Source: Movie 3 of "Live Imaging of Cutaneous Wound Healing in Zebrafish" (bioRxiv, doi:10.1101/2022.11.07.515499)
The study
The authors make small abrasion wounds (about 1.6 mm, or 1/16 inch, across) in the left flank of anaesthetised adult zebrafish, between the pelvic and anal fins. They press a rotary tool with a depth-limiting cowling against the skin for 10 s, then image the same living animals with a spinning disk confocal microscope.

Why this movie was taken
It follows neutrophils and skin in one wounded adult. The fish is Tg(lyz:DsRed), in the pigment-deficient casper background, and was bathed in far-red BODIPY dye. Magenta is lyz:dsRed, marking neutrophils; cyan is BODIPY, staining cell membranes. The left panel holds the colour key and a fish schematic whose grey oval marks the approximate wound site; the right panel is the confocal image (maximum-intensity projection). A still of the area before injury (about 0-4 s of the movie), which includes scales, is followed by a time-lapse of the intubated fish from 0.5 to 17.25 h after injury (about 5-16 s). Frame interval and scale are not given.

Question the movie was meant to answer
How do the neutrophil and BODIPY signals in and around the wound compare with before injury, and do they change over the following hours, and where?

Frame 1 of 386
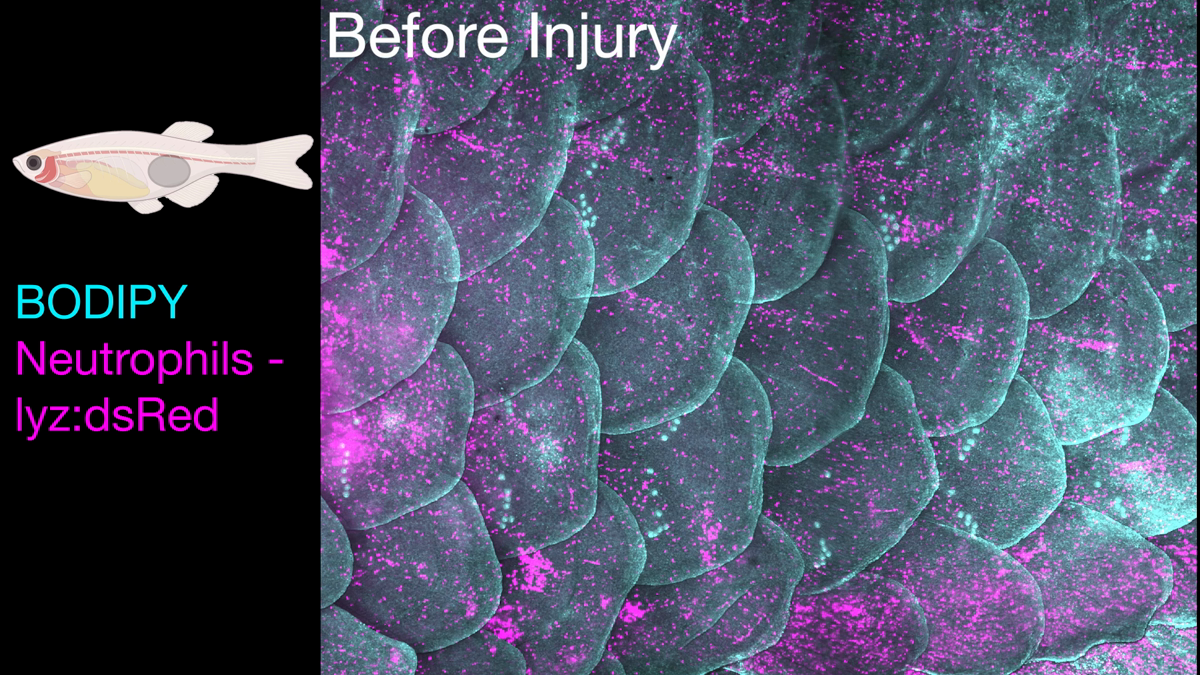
The flank skin of this adult fish is an armour of overlapping bony scales, each rooted in the dermis and wrapped in a thin living epidermis that seals the body from fresh water. Neutrophils, marked by lyz:DsRed, patrol this tissue and its vessels. In other zebrafish wounds, damaged epithelium releases cues such as hydrogen peroxide and chemokines that draw neutrophils in, while neighbouring keratinocytes spread to close the gap. The abrasion will test how both respond in an adult.

Here the barrier is intact: BODIPY outlines complete scale margins, their free edges pointing toward the tail, with no breach in the covering. The short rows of round, BODIPY-bright bodies on many scales are probably superficial neuromasts, lateral-line sense organs arranged in dorsoventral stitches.

Neutrophils are already numerous before injury. Most are scattered singly, but some form dense patches, especially ventrally, and others line up in streaks that may follow vessels or scale grooves. The diffuse reporter signal toward the head may come from deeper tissue. This uneven resting population means that recruitment must be judged against local baseline, not against zero. A still cannot show whether these cells are moving, and lyz can also label some macrophages.

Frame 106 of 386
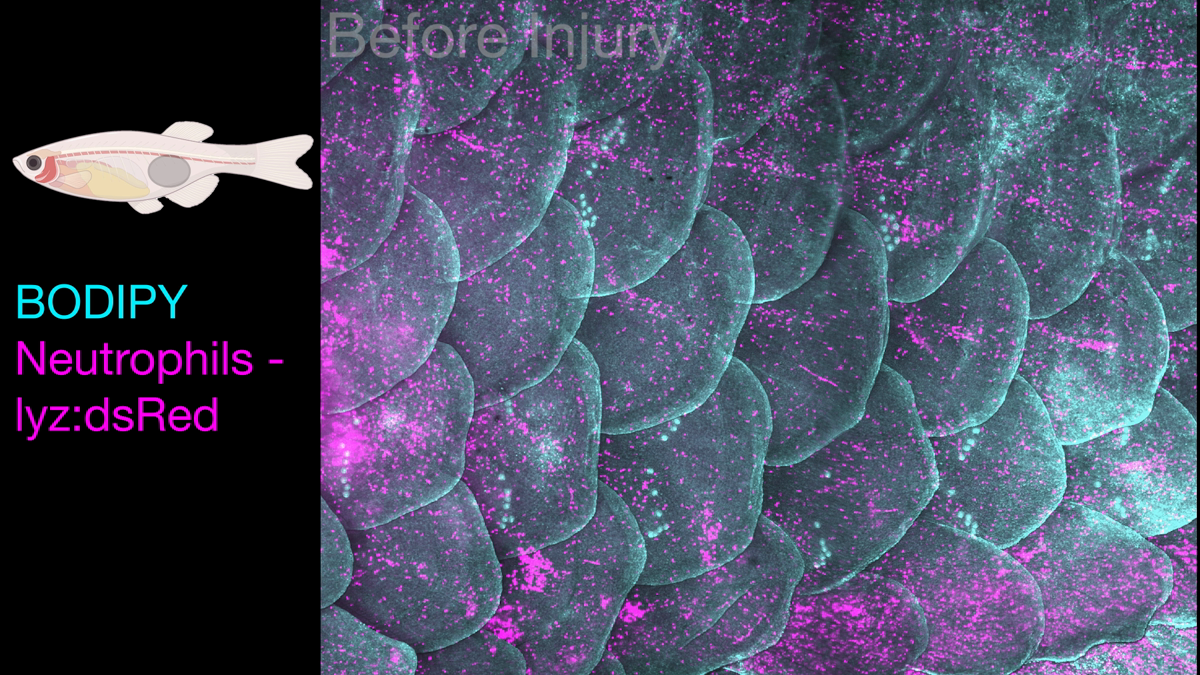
The skin and its neutrophils show no response here because this is still the same pre-injury image. Every scale margin and neutrophil keeps its place, which reflects a held still and says nothing about whether the living cells were stationary.

What is new is the marked injury site, which spans roughly a dozen overlapping scales, so the abrasion will challenge a whole patch of scale-bearing skin rather than a single epidermal gap. Inside it, neutrophils are mostly scattered or in short streaks, with compact clusters near the anterior ventral edge and several rows of presumed neuromasts. The densest broad ventral population lies mainly outside the boundary, toward the tail, and the diffuse reporter signal toward the head straddles or lies beyond it.

Neutrophils near the wound could therefore come from these neighbouring pools, from cells already within the site, or from the circulation. Abrasion may also remove some resident cells along with the epidermis and scales.

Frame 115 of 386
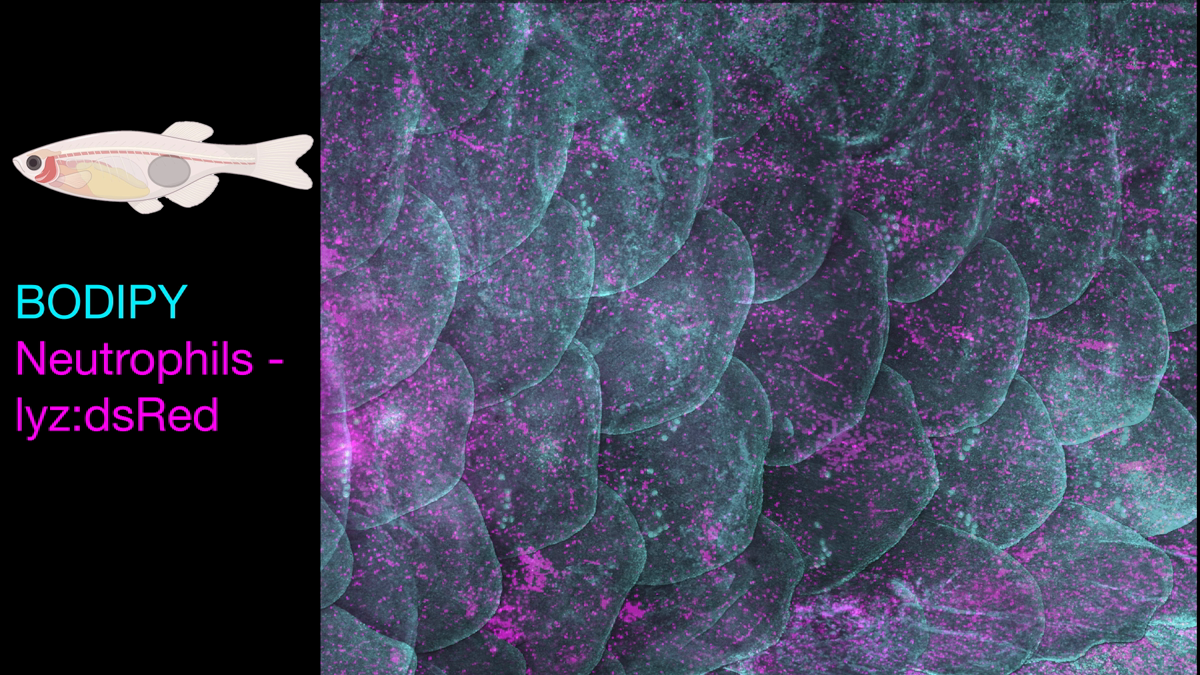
The skin passes from intact to injured here only through a dissolve: the pre-injury still is fading into the start of the time-lapse, which begins about 0.5 h after the abrasion and already seems to be running underneath. The wounding and the earliest response are not shown. Neutrophils seem to multiply in place and scale margins to dim, but neither is a real rate of recruitment or tissue loss, and margins that still look complete may belong to the fading image.

The incoming images already hint at a changed tissue. Neutrophil signal appears over a mid-flank scale that held few before, and BODIPY-bright linear streaks cross the ventral scales toward the tail. The first could be early recruitment, displacement by the tool, or simply a different alignment of the fish. The second is probably scraped or folded epithelium or exposed scale surface.

No wound outline is visible on the tissue in these frames, so my earlier placement of neutrophil pools inside or outside the site should be treated as approximate.

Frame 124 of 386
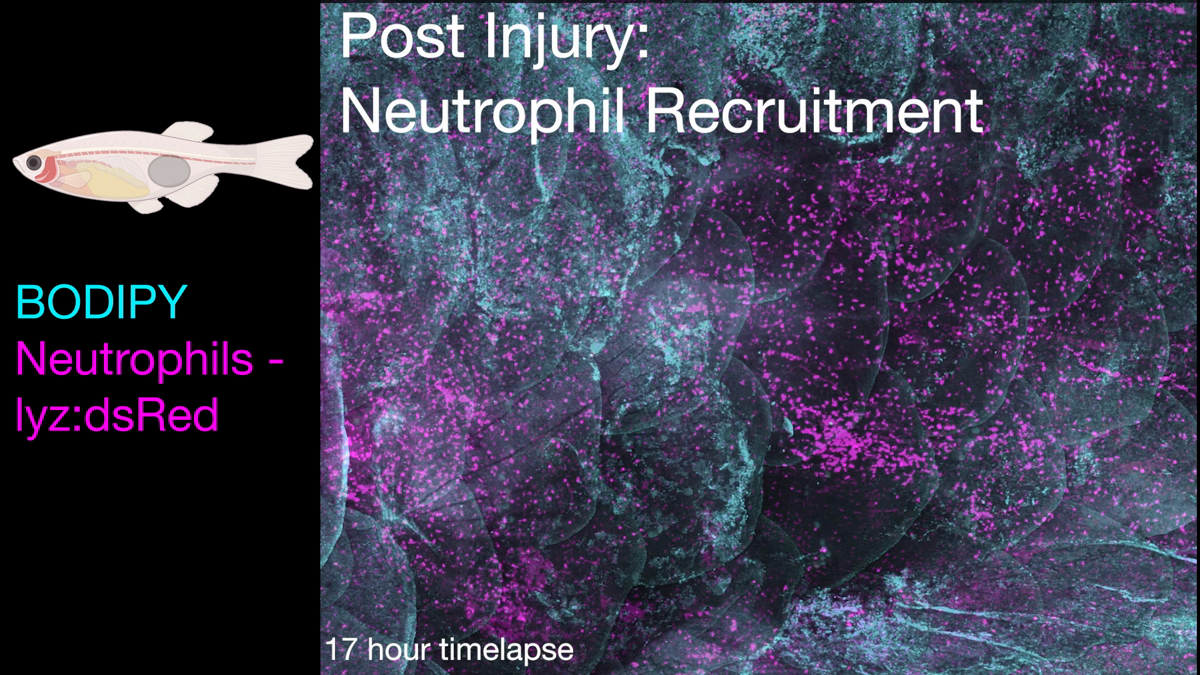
Within roughly the first 1.5 h after abrasion, the skin has lost its orderly covering and neutrophils are already distributed differently from before injury. BODIPY no longer outlines smooth scales across much of the flank. It marks ragged, bright patches toward the head and mid-flank, probably torn or crumpled epithelium and debris that take up the dye, beside a dim expanse toward the tail where the stained covering may have been stripped or thinned. The faint scale arcs there may be residue of the fading still.

Neutrophils are dense across this dim area and packed into a mid-flank cluster where the still showed few. Rapid recruitment from neighbouring tissue or vessels would explain this, but removing the overlying tissue could also expose cells already present or make them look brighter. The scales left at the wound's edge do not line up with those in the still, so the two views are not matched cell for cell. The compact anterior ventral clusters are less distinct, through dispersal, removal, a changed focal depth or this misalignment.

The time-lapse is running beneath the end of the dissolve, so shifts in the cluster may include real cell movement, but the fade prevents their being read as migration.

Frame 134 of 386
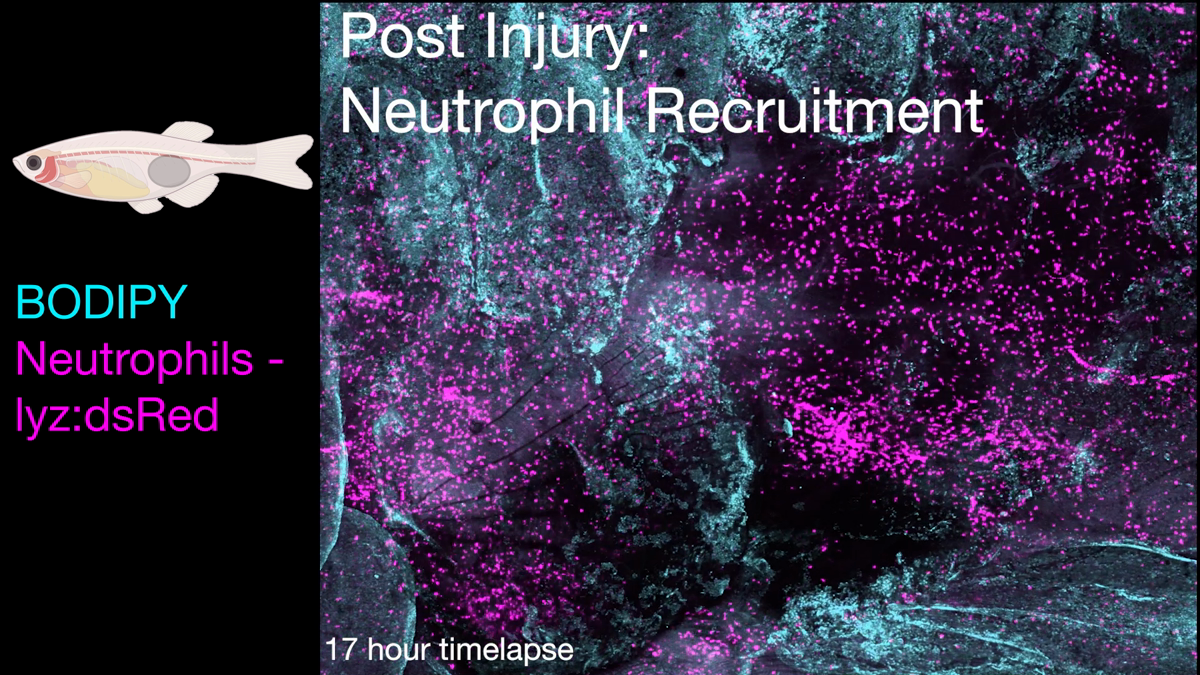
With the dissolve over, the abraded skin shows a heavily disrupted barrier and a large but uneven neutrophil population. The scale arcs toward the tail have vanished, confirming that they belonged to the pre-injury still. A broad patch there is nearly free of BODIPY, probably where epithelium, and perhaps scales, were scraped away, while ragged stained tissue persists around it.

Neutrophils lie scattered across this patch, with a tight cluster at its ventral side. The cluster holds its place, as cells would if retained by a local cue or trapped in damaged tissue; its brightening largely reflects the fade. Just ventral to it, a dark zone has few neutrophils and little BODIPY, so loss of stain alone does not predict where they gather. That zone could also lie outside the imaged depth.

Many scattered cells change position between time points, suggesting motility, but no shared direction is evident. A curved streak toward the tail varies without a trend, perhaps neutrophils passing along a vessel. No BODIPY edge visibly advances.

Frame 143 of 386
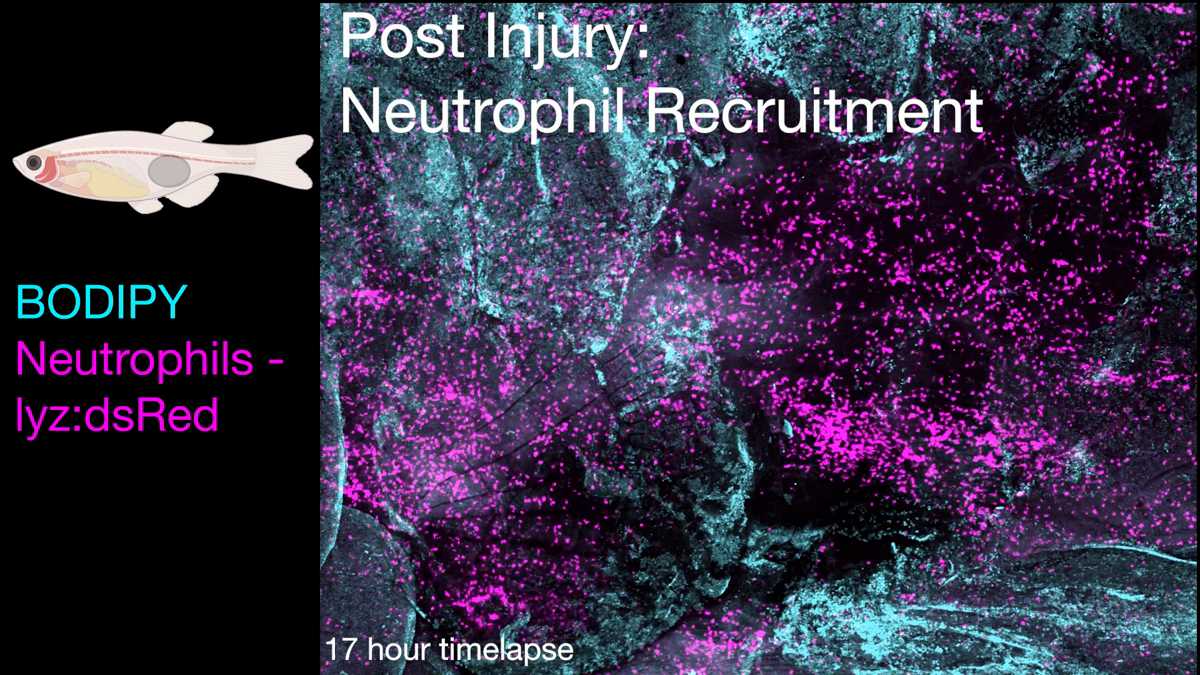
Neutrophils are now accumulating in a band along the ventral side of the BODIPY-poor patch. The cluster there keeps its core while cells fill in on its tailward side, joining it to the looser group beyond. This builds over successive time points after the dissolve has ended, so it is better evidence for recruitment than the earlier brightening. A local chemoattractant from damaged tissue, perhaps amplified by neutrophil signals such as LTB4 as in other swarms, could explain it, but the cells' source and paths cannot be followed.

Near the anterior ventral edge, scattered neutrophils tighten into a small cluster, so gathering occurs at more than one site. The curved streak toward the tail fades early, perhaps because neutrophils left a vessel or its flow changed.

A BODIPY-stained strip appears abruptly in the dark zone ventral to the band. This looks more like a flap shifting into the imaged depth than a keratinocyte sheet advancing, and most of the patch remains bare.

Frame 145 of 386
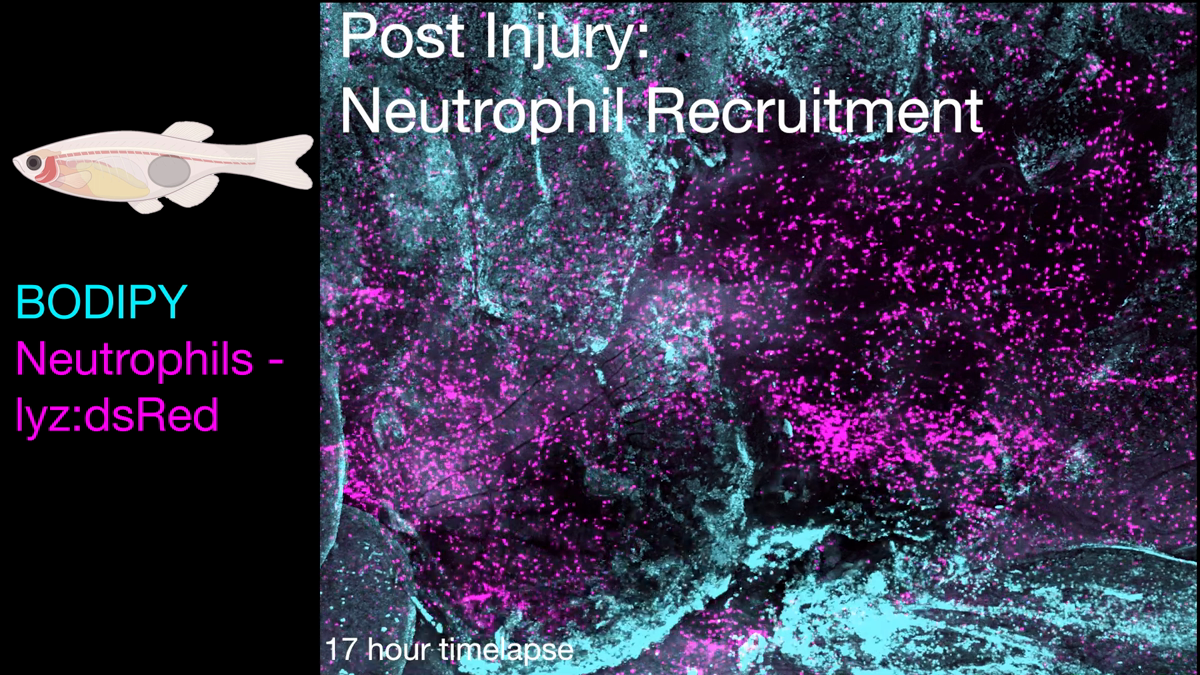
The ventral tissue abruptly gives a much stronger BODIPY signal, while the neutrophil pattern barely changes. The strip beside the dark zone, the ragged ventral edge toward the head and the scales below all brighten together, largely within their existing outlines and with many new rounded grains on the scales. Dorsal BODIPY does not rise with them, so this is not a uniform gain in dye signal. Such a sudden, regional step is too fast for new membrane or keratinocyte growth. A shift of the ventral flank relative to the imaged depth is possible, but it should also have changed which neutrophils and scale contours are visible, and these keep their places. Sudden dye uptake therefore fits at least as well, either because damaged surface cells became permeable or because fresh dye reached the ventral side. The strip's earlier appearance now looks like the start of this regional change rather than a separate flap moving.

Neutrophils hold their dense core along the ventral side of the bare patch, though single cells around it rearrange. The cluster therefore persists without a clear further gain, and no epithelial edge closes over the patch.

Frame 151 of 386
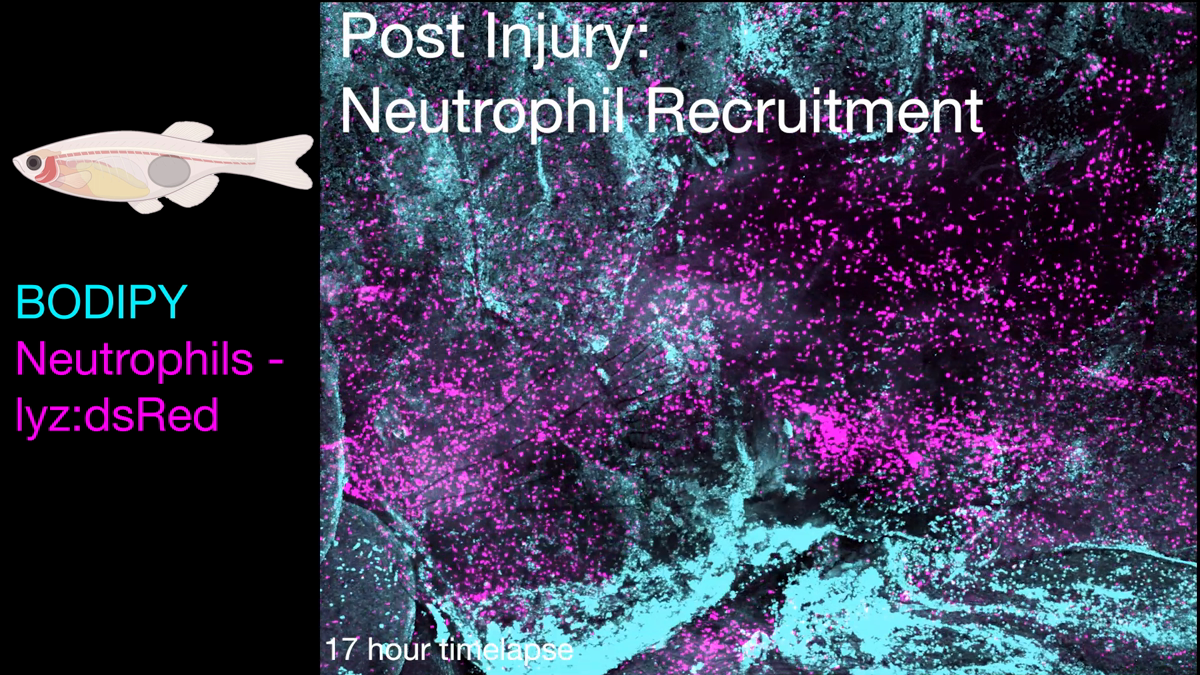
Neutrophils keep their focus along the ventral side of the bare patch while the wider population increases slightly toward the head. The dense core stays in place and a second compact knot forms just tailward of it, within a band that is still gaining cells at its tailward end. Cells there may be drawn into local foci, although their paths cannot be followed. In larval zebrafish wounds, too, neutrophil clusters can form and dissolve repeatedly (PMC8298094). On the head side, more scattered cells occupy the previously sparse ventral tissue, consistent with continued recruitment. The small anterior ventral cluster has lost its definition, so gathering there was brief, or the brightening stain now hides it. The tailward streak reappears and fades again, which fits intermittent passage along a vessel.

Ventral BODIPY brightens for one or two more time points and its grains merge into broader patches; on the ventral scales it then levels off. A rapid rise to a plateau fits dye accumulating in damaged or dying epithelium, although a change in depth is not excluded. The bare patch still shows no advancing stained edge, so no re-covering is evident.

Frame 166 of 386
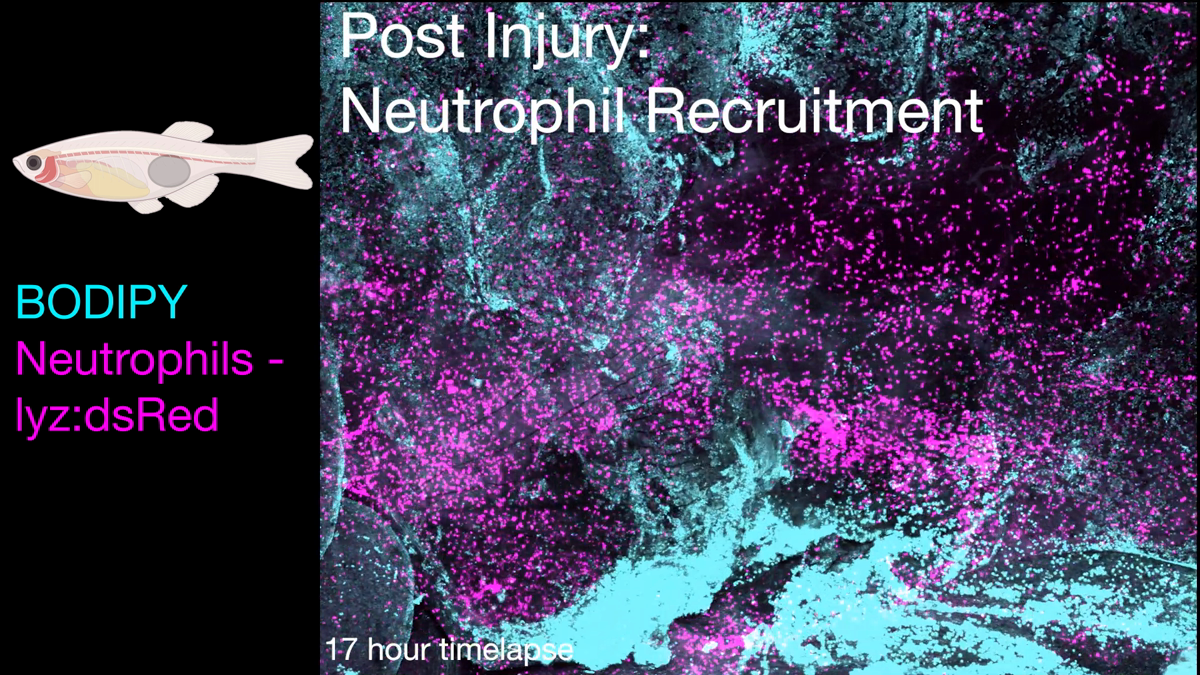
Neutrophils keep spreading their response beyond the persistent core, over roughly an hour if playback is even. The tailward knot merges into a broader band whose tailward end nearly doubles its neutrophil cover, so the knot was a step in the band's growth rather than a separate lasting focus. From that end, neutrophils begin to line a curved, BODIPY-speckled track running ventrally to the scales, perhaps a torn scale margin that guides or retains them. On the head side they grow denser in the ventral tissue, consistent with further recruitment, though their source remains unseen.

Ventral BODIPY first clears slightly, then jumps twice more and thickens into nearly continuous sheets, and grains speckle the dark zone next to the neutrophil band. Repeated jumps, each with grains filling in at once across the ventral side, favour pulses of dye uptake by damaged or shedding epithelium over a single body-wall movement, although depth changes could contribute. They lack the coherent front expected of migrating keratinocytes. The main bare patch stays essentially unstained and dotted with neutrophils, so inflammation is broadening without visible re-covering there.

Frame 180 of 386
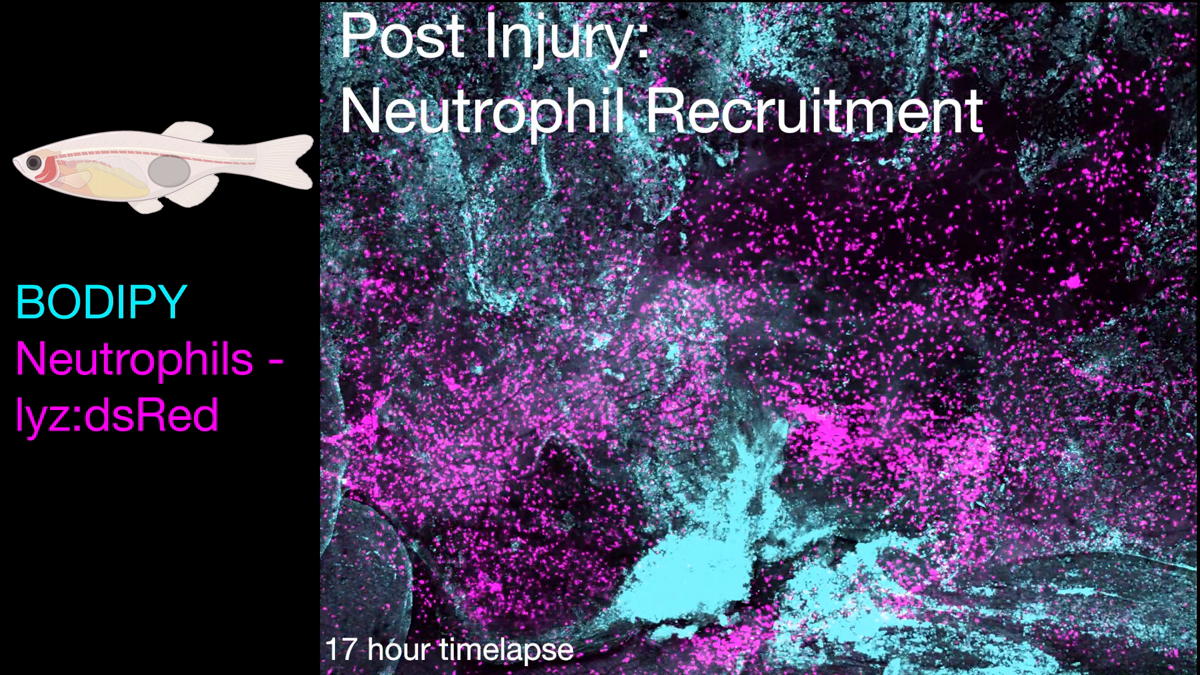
The ventral tissue is now losing BODIPY from many of the places that had just filled. Over nearly an hour, if playback is even, the headward edge of the bright sheet draws back step by step toward the tail, while the remaining stain stays intense and thickens in the strip climbing beside the neutrophil core. The tailward scales also lose their grains, exposing their surfaces. This reversal weakens my explanation of lasting dye uptake: the stained material is probably loose epithelium, mucus or debris that is contracting, shifting or being shed, although depth drift could contribute. Closure by keratinocytes would not be expected to retreat this way.

Neutrophils become denser in the head-side ventral tissue. Retreating stain may uncover some, but they also increase where little stain had lain, supporting continued recruitment. A sparse pocket persists at that area's dorsal tip. The persistent core holds its place, and neutrophils still line the curved tailward track as its BODIPY grains thin, so they do not depend on that stained material to stay there. The main bare patch remains uncovered.

